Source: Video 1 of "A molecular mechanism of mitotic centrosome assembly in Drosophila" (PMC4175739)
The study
The authors ask how the pericentriolar material (PCM), the protein matrix around centrioles, is built for mitosis. They bleach GFP-tagged centrosomal proteins in living syncytial Drosophila embryos and follow fluorescence recovery by spinning disk confocal microscopy.

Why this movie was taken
It compares two proteins bleached in S phase. Top row: AurA-GFP (wild-type background). Bottom row: DSpd-2-GFP (dspd-2 mutant background). Left (A, D): one centrosome, greyscale, maximum intensity projection; brightness reports the GFP fusion. Middle (B, E): fluorescence profile across the centrosome, averaged from at least 10 centrosomes and mirrored about its centre; blue, before bleaching; red, recovering. Right (C, F): the same, with each recovery profile (purple) rescaled so its peak equals 1, so that only shape is compared. Horizontal axes run from about -3 to +3 µm; the images have no scale bar. Bleaching is t = 0. The rows have different clocks: top -1.0 to 13.6 s, bottom -10 to 130 s, over 15 frames.

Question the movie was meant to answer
Where within the centrosome does the fluorescence of each protein return after bleaching, and does the shape of its distribution change with time?

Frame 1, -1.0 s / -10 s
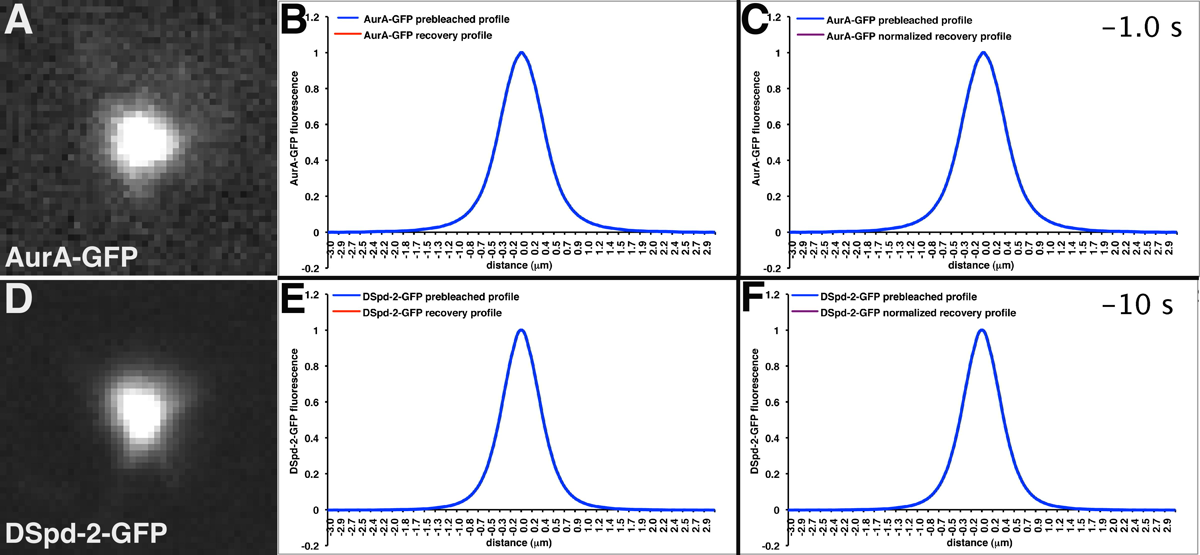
Each centrosome in this syncytial fly embryo is a centriole pair wrapped in PCM, the protein matrix that recruits γ-tubulin complexes and organises microtubules. Nuclei here cycle rapidly between S phase and mitosis without gap phases, and from other work their mother centrioles organise large amounts of PCM even in S phase (PMC4631861). DSpd-2 helps build the scaffold around the centrioles; Aurora A is a mitotic kinase that DSpd-2 helps recruit (PMC11804907), so it is probably more a client than a structural part. Because DSpd-2-GFP is expressed in a dspd-2 mutant, the fusion should do the protein's work, whereas AurA-GFP shares its sites with endogenous kinase.

Before bleaching, both proteins are concentrated at the centrosome, AurA reaching slightly farther out: its averaged profile falls to half at about 0.40 µm from the centre against 0.34 µm for DSpd-2, and both near baseline by 1–1.5 µm. Yet a steady distribution like this cannot show whether molecules are fixed or constantly exchanging, or where they enter, and mirroring makes the symmetry uninformative. Bleaching will darken the resident molecules, so returning fluorescence will mark new arrivals: binding throughout the PCM should restore the whole profile together, while loading near the centrioles followed by outward movement should give a narrow profile that broadens.

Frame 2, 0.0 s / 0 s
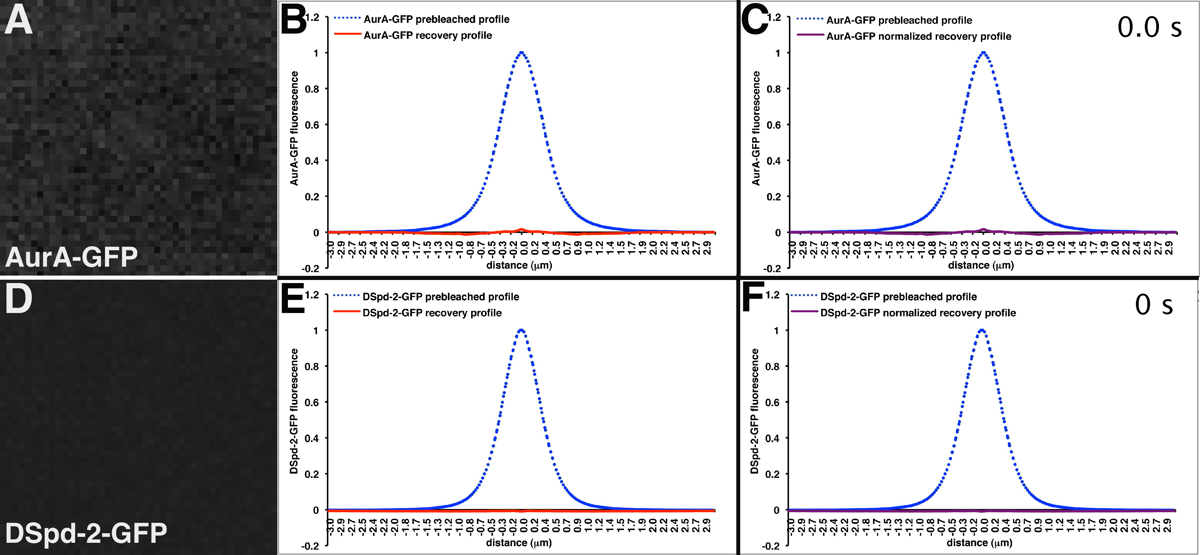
The bleach has switched off the GFP without, as far as is known for such pulses, dismantling the centrosome: the PCM is presumably still in place, with its AurA and DSpd-2 molecules bound but dark. Both centrosomes vanish into the cytoplasmic background, and both averaged profiles drop to baseline across their whole width, so centre and periphery start from the same near-zero level. That matters because an unbleached rim or core would later pass for a site of incorporation.

DSpd-2 is flat, whereas AurA keeps a bump of only 1–2% of its former peak at the centre. This could be a few surviving fluorophores or kinase that exchanged during the bleach itself; it is too small to decide. The rescaled profiles are also flat, so there is no shape to compare yet. Any real recovery must now come from fluorescent protein in the surrounding cytoplasm, which the syncytium shares among its nuclei and can probably supply quickly by diffusion.

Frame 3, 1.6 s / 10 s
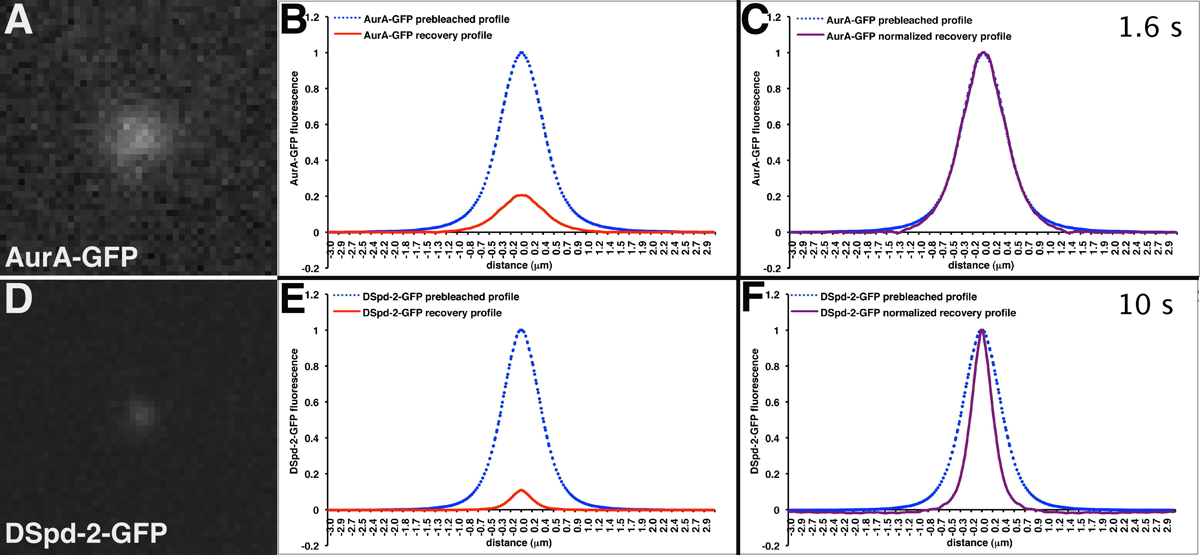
The two proteins are re-entering the centrosome in different places. AurA exchanges throughout the PCM: by 1.6 s its peak has returned to about 21% of the pre-bleach value, and the rescaled profile lies almost on the original, apart from slightly low outer tails. Cytoplasmic kinase therefore probably permeates the matrix and swaps with dark kinase at sites throughout it, as expected of a client.

DSpd-2 instead adds first around the centrioles. After 10 s its peak is only about 11%, roughly a tenfold lower average rate, and the rescaled profile is much narrower, falling to half at about 0.19 µm rather than 0.34 µm and reaching baseline near 0.6–0.7 µm. That width approaches the optical limit, so the true loading zone may be smaller still. AurA's quick access to the outer PCM argues against a general diffusion barrier, favouring binding sites near the centrioles. Faster turnover in the centre than the periphery could look similar. The timing of any later spread should separate them: independent peripheral exchange should be fastest at the start, whereas molecules arriving from the core should fill the periphery after a delay.

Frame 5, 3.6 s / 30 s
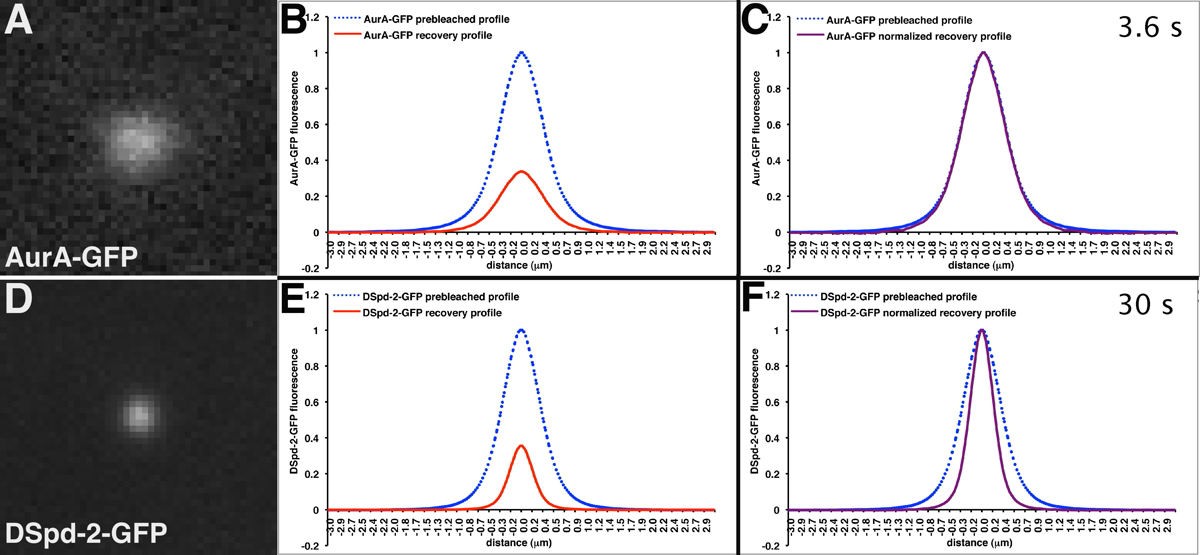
The centrosome keeps adding DSpd-2 mainly around the centrioles, at a nearly constant rate: the central peak climbs from about 11% through 24% to 36% in 20 s, with no sign yet that the inner sites are filling up. The rescaled profile has perhaps widened slightly, but it remains much narrower than before bleaching, so most of the outer PCM still holds dark protein. A slight widening would fit the first outward movement of newly loaded molecules, but slow peripheral exchange could also produce it.

AurA continues to exchange throughout the matrix, rising from 20% to about 34% in 2 s while its rescaled shape stays almost unchanged. Its rise is slower than in the first 1.6 s, as expected when dark kinase is progressively replaced. Both proteins have now recovered about a third of their central signal, yet only AurA has its full width, so weak signal alone cannot explain DSpd-2's confinement.

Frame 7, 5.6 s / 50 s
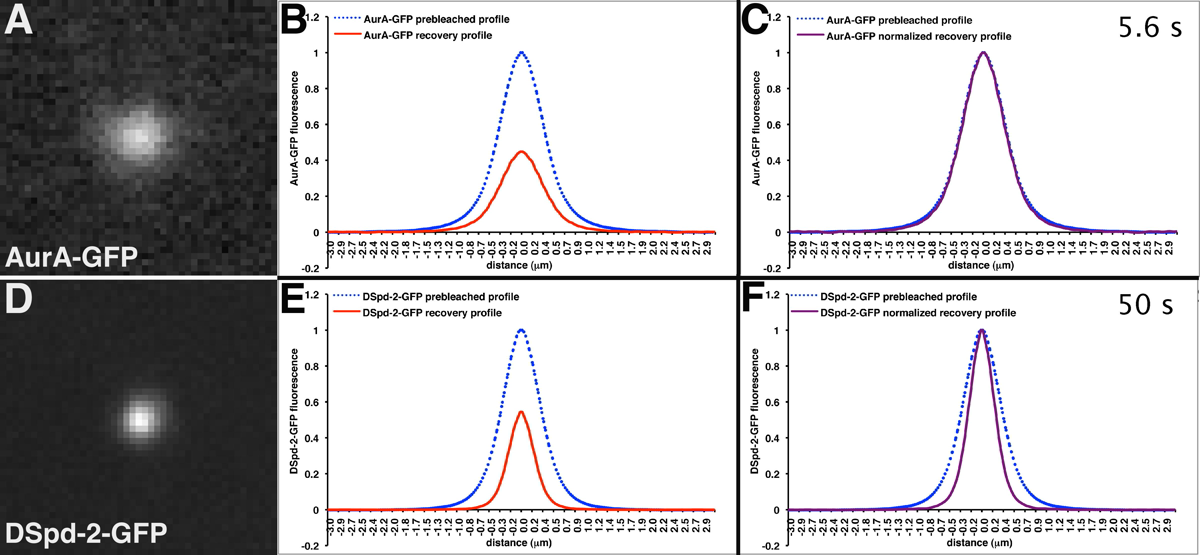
DSpd-2 continues to load around the centrioles, and labelled molecules are probably starting to reach the adjacent PCM. The central peak rises from about 36% through 47% to 54%, while the rescaled profile's flanks and feet edge outward, from about 0.21 to 0.23 µm at half height. About 0.4 µm from the centre, DSpd-2 gains about 10 points in these 20 s, nearly as much as in the whole first 30 s. Filling that speeds up while the centre slows slightly fits molecules joining a central scaffold and then moving outward; independent slow exchange would be expected to be fastest at the start. The acceleration is still small. Because the outer PCM remains largely dark, the centrosome as a whole has regained well under half of its DSpd-2 signal, despite the central figure.

AurA reaches about 45%, still at full width and still slowing, consistent with exchange at sites throughout the matrix. DSpd-2 now exceeds it in central recovery yet remains narrower, further weakening low signal as the explanation.

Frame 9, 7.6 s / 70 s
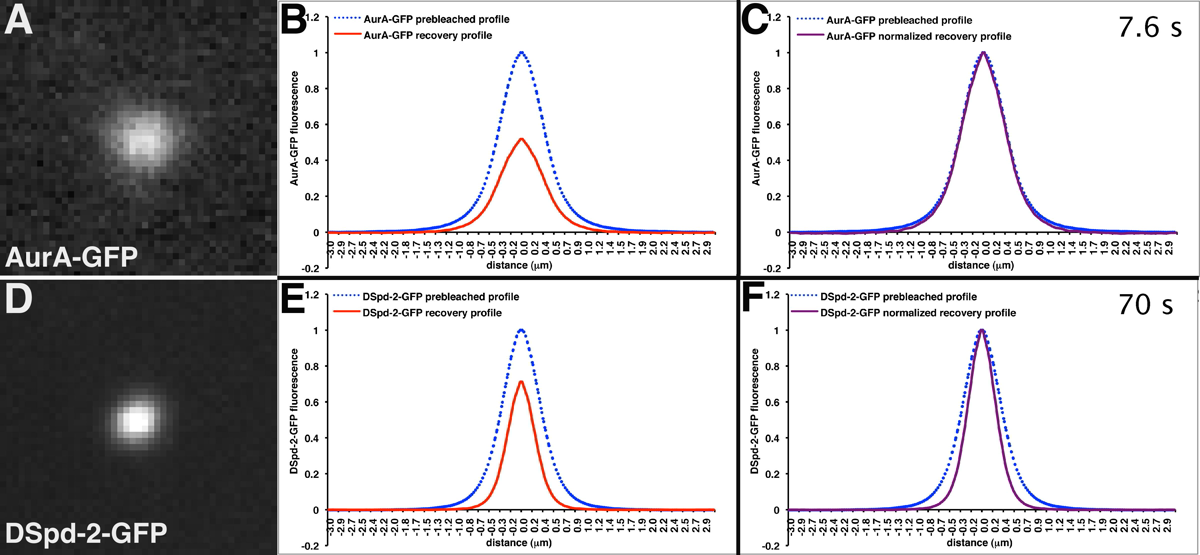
The centrosome is still adding DSpd-2 around the centrioles: central recovery goes from about 54% through 64% to 71%, gaining 17 points in 20 s against 19 in the preceding 20 s, so the rise is easing only gently. Exchange starting at the 10 s rate and heading for the old level would have reached only about 55% by now. Either new molecules stay a while before leaving the core, or the centrosome is gaining DSpd-2 beyond its earlier level; the central curve alone cannot separate these.

The adjacent PCM is filling faster than before: about 0.4 µm out, DSpd-2 gains about 14 points, against 10 in the preceding 20 s, and the rescaled half height moves out to 0.25 µm. Independent peripheral exchange should slow with time, not quicken, so this favours delayed arrival from the core, although the outer PCM remains under-filled. The spot's larger bright centre overstates the filling, because its brightest pixels are saturated.

AurA reaches about 52%, gaining less than in the previous 2 s, with its shape nearly unchanged: exchange throughout the matrix continues.

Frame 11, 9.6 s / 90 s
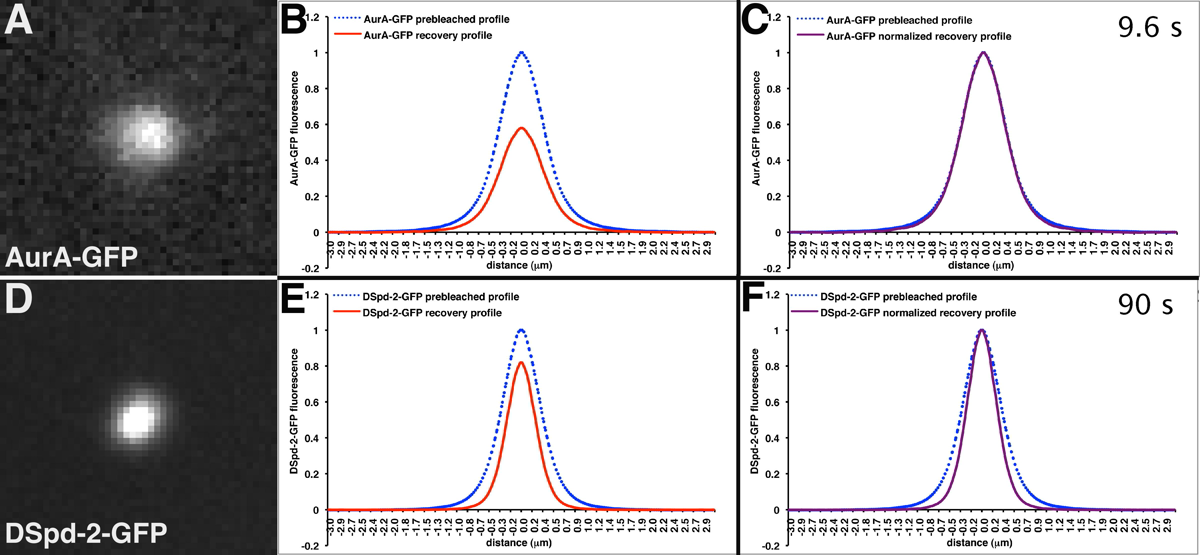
The centrosome is still loading DSpd-2 around its centrioles, but the central gain is now slowing clearly: recovery rises from about 71% through 76% to 82%, or 11 points compared with 17 in the preceding 20 s. Exchange at one fixed rate would give this slowing if the centre were heading for a level above the pre-bleach one, so a modest gain of DSpd-2 by the centrosome explains the central curve as well as a long stay in the core does.

The adjacent PCM does not slow to the same extent. About 0.4 µm out, DSpd-2 gains about 12 points, now more than the centre itself, and the rescaled half height reaches 0.27 µm. Newly loaded molecules are probably moving out from a core that is mostly relabelled, while the PCM beyond about 0.5 µm still lags well behind.

AurA reaches about 58% with its rescaled shape close to the original except in the faint outer tails, so its exchange throughout the matrix continues.

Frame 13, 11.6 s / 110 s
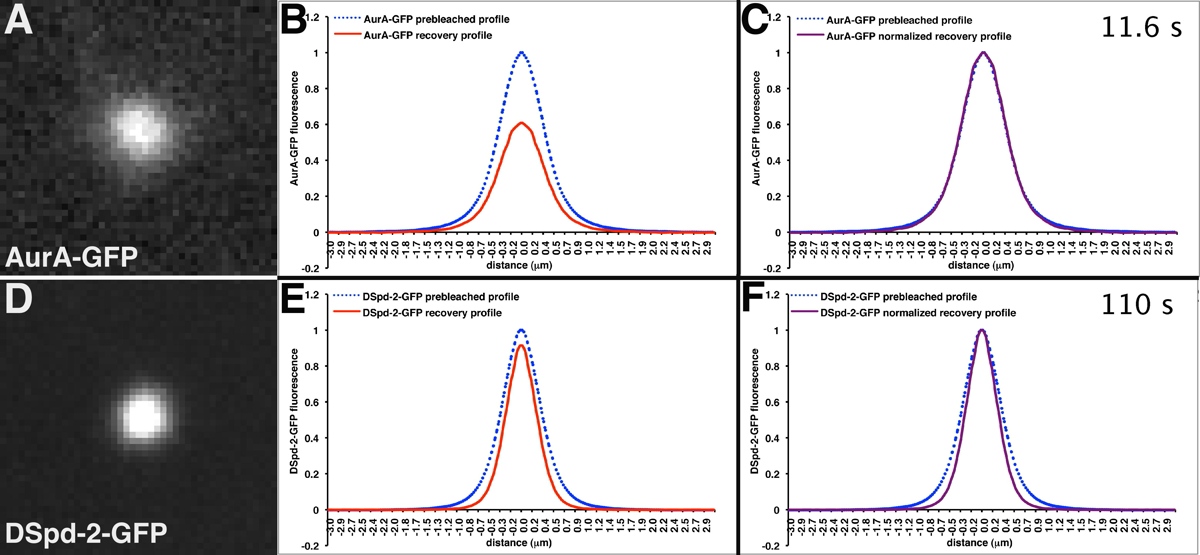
The centrosome has nearly refilled its central DSpd-2 signal while its outer PCM still lags. Central recovery rises from about 82% to 91% by 100 s, then barely changes to 110 s. The 20 s gain of 10 points is close to that of the previous 20 s, so the step and the pause are probably scatter and not a plateau.

About 0.4 µm out, DSpd-2 climbs from about 47% to 59%, again a little more than the centre gains. The rescaled profile now falls to half at about 0.28 µm, against 0.19 µm at 10 s, so the broadening is real over the series even though each step is small. As the core fills, almost any slower exchange at the periphery would widen the rescaled profile, so broadening alone discriminates less now. The better evidence is timing: the flank gained only about 11 points in the first 30 s and has gained 12–14 in each 20 s since 50 s, as expected if its molecules come through the core.

AurA gains only about 3 points, to 61%, still at full width. A slower-exchanging pool, or depletion of fluorescent kinase by the bleach or imaging, could explain the slowing.

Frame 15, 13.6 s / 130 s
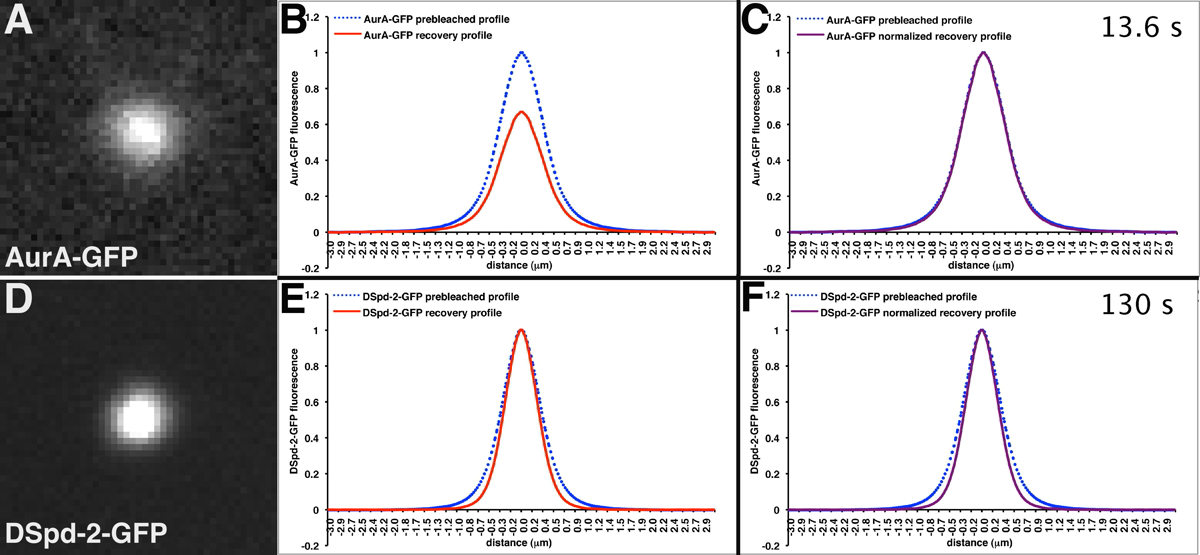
The centrosome has brought its central DSpd-2 signal back to the pre-bleach level within 130 s while its outer PCM is still under-filled. The peak rises from about 91% through 94% to 100%, so the pause at 110 s was not a plateau. Reaching 100% without levelling off, with dark protein still outside, hints that the centrosome may also be gaining DSpd-2; if so, added molecules could mask some old ones that stay in the core.

DSpd-2's profile has broadened a little more, to about 0.3 µm at half height, but its flanks and feet remain inside the original: recovery is about 73% at 0.4 µm and about a third at 0.8 µm. The early narrow profile, and flanks that filled slowly at first and faster later, best fit incorporation around the centrioles followed by slow outward movement. No individual molecules were followed here, but in other work single DSpd-2 molecules joined close to the mother centriole and left farther out (PMC11804907).

AurA rises from about 61% to 67%, still at full width. Most of this comes in one final step, so the overall slowing still leaves room for a slower pool or depletion; its behaviour remains that of a client exchanging throughout the matrix.

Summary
The centrosome renews a scaffold protein and a kinase in different ways. Before bleaching, both surround the centrioles, AurA reaching half height at about 0.40 µm and DSpd-2 at 0.34 µm; at t = 0 both signals drop to near baseline. AurA then returns across the whole PCM: its peak reaches about 21% at 1.6 s, 45% at 5.6 s, 58% at 9.6 s and 67% at 13.6 s, with almost no change in shape. Cytoplasmic kinase probably permeates the matrix and exchanges at sites throughout it, including those on resident, bleached DSpd-2, which is known to help recruit AurA (PMC11804907).

DSpd-2 returns more slowly and first around the centrioles. At 10 s its peak is about 11%, with half height near 0.19 µm from the centre. The peak rises to about 54% at 50 s, 82% at 90 s and 100% at 130 s, while half height widens to about 0.3 µm and the outer PCM stays under-filled. About 0.4 µm out, DSpd-2 gains only 11 points in the first 30 s but 12–14 in each 20 s after 50 s, while the centre slows throughout. The likely sequence is loading near the centrioles, then slow movement outward, supplying scaffold to the surrounding PCM.

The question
The movie answers clearly where each protein's fluorescence returns, and largely why the distribution changes. AurA recovers throughout the PCM, and its shape is essentially constant from 1.6 to 13.6 s. DSpd-2 recovers first around the centrioles (10 s), and its profile broadens slowly through 50, 90 and 130 s without reaching its original width. AurA at 9.6 s and DSpd-2 at 10 s make the fairest comparison: the same elapsed time, but full width against narrow. Slow independent exchange at the periphery could broaden the profile but should be fastest at the start, so the accelerating flank favours outward movement. Profiles do not track molecules; other work did, and found single DSpd-2 molecules binding about 0.35 µm from the mother centriole and leaving about 0.76 µm away (PMC11804907). The optical limit hides the true loading zone here; at higher resolution recovering DSpd-2 forms a ring around the mother centriole (PMC4631861).

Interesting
1. DSpd-2's core reaches 100% without a clear plateau while the outer PCM still lags, and the central curve is well described by one rate heading above the old level. The centrosome may be gaining DSpd-2. Confidence is moderate: DSpd-2 is known to accumulate through much of S phase (PMC9156973, PMC6733597), but unbleached centrosomes in this paper's other recordings changed from no gain to about 12% over a similar time, on clipped images. Unsaturated totals at bleached and unbleached centrosomes in the same embryo would test this.

2. The DSpd-2 centrosome shown has uneven projections before bleaching, but a compact, rounded signal at 130 s. Its peripheral extensions may be old scaffold that is renewed last, perhaps shaped by microtubules. Confidence is low to moderate: this is one centrosome, but the paper's super-resolution recording likewise shows a spiky DSpd-2 network returning first as a ring. Photoconverting DSpd-2 and imaging old and new protein together, with and without microtubule depolymerisation, would test it.

3. AurA's outer tails lag slightly: about 1 µm out, recovery stays near three quarters to four fifths of the central recovery until about 10 s, and approaches nine tenths only by 13.6 s. A small peripheral pool, possibly bound to microtubules or other partners, may exchange more slowly. Confidence is low, because the bleach also dims the nearby cytoplasm and background subtraction of a weak signal could do the same. Faster imaging of more centrosomes, with recovery fitted separately for centre and periphery, would tell.

